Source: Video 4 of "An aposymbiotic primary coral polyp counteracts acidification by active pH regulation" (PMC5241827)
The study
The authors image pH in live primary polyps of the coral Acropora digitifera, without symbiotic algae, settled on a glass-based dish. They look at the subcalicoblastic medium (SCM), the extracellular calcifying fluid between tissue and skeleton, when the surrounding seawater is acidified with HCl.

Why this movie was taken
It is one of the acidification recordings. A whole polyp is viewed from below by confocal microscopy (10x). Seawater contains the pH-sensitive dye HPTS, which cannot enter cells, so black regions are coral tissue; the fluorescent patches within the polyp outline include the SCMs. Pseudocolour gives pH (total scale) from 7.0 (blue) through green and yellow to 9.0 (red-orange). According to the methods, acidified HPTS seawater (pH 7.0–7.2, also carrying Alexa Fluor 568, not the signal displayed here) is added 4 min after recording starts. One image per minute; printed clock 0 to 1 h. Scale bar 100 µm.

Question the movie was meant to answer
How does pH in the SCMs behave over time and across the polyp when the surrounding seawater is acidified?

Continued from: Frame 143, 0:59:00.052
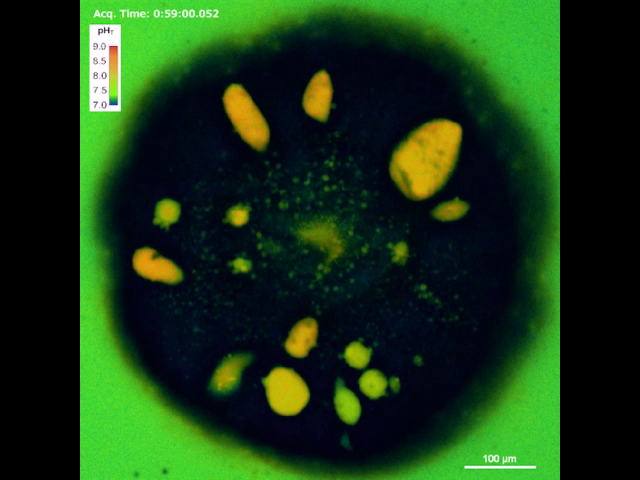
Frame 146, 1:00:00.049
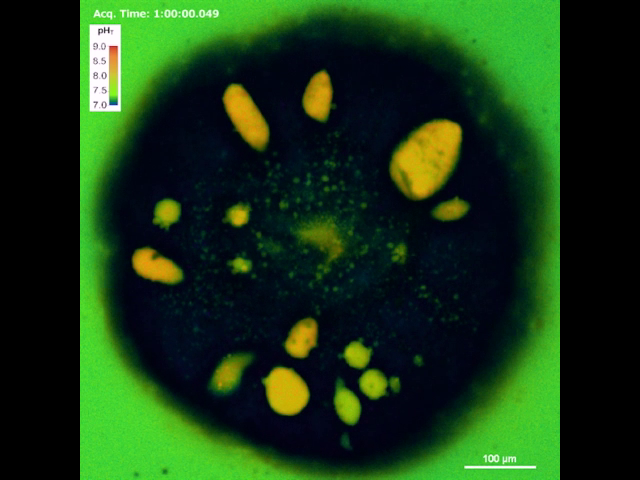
The calicoblastic tissue is still closing the small inner pocket on the speckled side, which dims and splits further into a few dots a minute after it began to break up. This is its second closure, so tissue there appears to press onto the substrate and lift off repeatedly. One elongated marginal pocket is also slimming, by about a sixth since minute 56, though most other pockets keep their shape.

The spur-bearing twin gains slightly, to about 8.1, and the chain's main pocket rises to nearly 7.8, against seawater still near 7.2. Acid removal therefore still exceeds entry there. The larger speckled pocket holds near 8.1, and the chain's outermost pocket stays near 7.1.

Over the hour, the tissue slowed but did not block acidification, lost its gradient almost everywhere, then rebuilt it in a wave across the polyp and in later local steps, to different levels. Proton removal is the probable driver, but the dye reports only pH, so it cannot separate pumping from changes in leak or bicarbonate supply.

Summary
The calicoblastic epithelium encloses pockets of SCM against the dish and keeps them alkaline, probably by removing protons. HPTS fills these pockets although it cannot enter cells, which suggests a leak between cells. At 0 min the large pockets read about pH 8.3–8.4 and the small cluster 8.1–8.2, against 7.8–8.0 in seawater. Seawater fell to about 7.2 at 5–6 min, and SCM followed more slowly: the peripheral cluster and twins fell first, several inner pockets later. By 12 min the twins and chain were near 7.1, slightly below the imaged seawater; by 16 min almost all SCM was at or below seawater pH. From 17 to 21 min a wave of re-alkalinization crossed the polyp, from one margin to the opposite side, while seawater stayed acidic. A second, broad rise followed at 25–29 min, largest in the non-spurred twin, which later drifted down and jumped again to about 8.3 at 49–51 min; the spur-bearing twin recovered slowly. Meanwhile tissue repeatedly closed and reopened pockets. At 60 min most large pockets were near 8.0–8.2, the main cluster and chain pockets near 7.8, and the outermost chain pocket had not recovered.

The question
SCM pH falls after acidification, with a lag, then recovers in most pockets although the seawater remains acidic. Timing and final level differ among pockets of one polyp, even between neighbours, but recovery onset is ordered in space. The movie answers the descriptive question clearly: 0 min shows high pH, 9 min uneven decline, 16 min an almost complete loss of the gradient, 20 min the recovery wave in passage, and 39 and 60 min a restored but unequal gradient. It only partly explains the behaviour. Proton removal is inferred, and leak, bicarbonate supply and CO₂ are not separated. This is one polyp without an unacidified control here, pH values come from the pseudocolour scale, which is coarse below 7.4, and closing pockets become too dim for reliable pH.

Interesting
1. SCM became more acidic than the imaged seawater (10–18 min), by roughly 0.1 unit. Trapped respiratory CO₂ or low SCM alkalinity could explain this. I am fairly sure of the direction, less of the size, and unsure of the cause. In a companion polyp acidified the same way, pockets stayed above about 7.7, which makes a general scale offset less likely but shows that polyps differ. Test: calibrate the dye inside pockets, map seawater pH around the polyp, and vary CO₂ and alkalinity separately.

2. Re-alkalinization began in one marginal pocket and swept across the polyp in about 3.5 min, roughly 100–200 µm per minute, with further shared rises at 25–29 and 49–52 min. A signal passing through the epithelium may switch transport on. I am confident of the jumps and the overall direction, less of a smooth front, because one far inner pocket rose early and the first pockets to acidify tended to recover last. Test: image calcium and SCM pH together at faster rates, with Ca²⁺-ATPase, bicarbonate-transport or gap-junction inhibitors.

3. Pockets closed to dots and sometimes refilled with alkaline fluid; one inner pocket closed (34–39 min), refilled (42–44 min) and closed again (58–60 min). Tissue probably presses onto and lifts off the substrate, renewing SCM. I am fairly sure of the reversibility, less of the mechanism. One pocket shrank before the acid, and small SCM pockets contract in unacidified polyps of this species (PMC5627507), so acid is not required; near-closure of a large pocket is less expected. Test: z-stacks with a membrane dye, unacidified controls and actomyosin inhibitors.

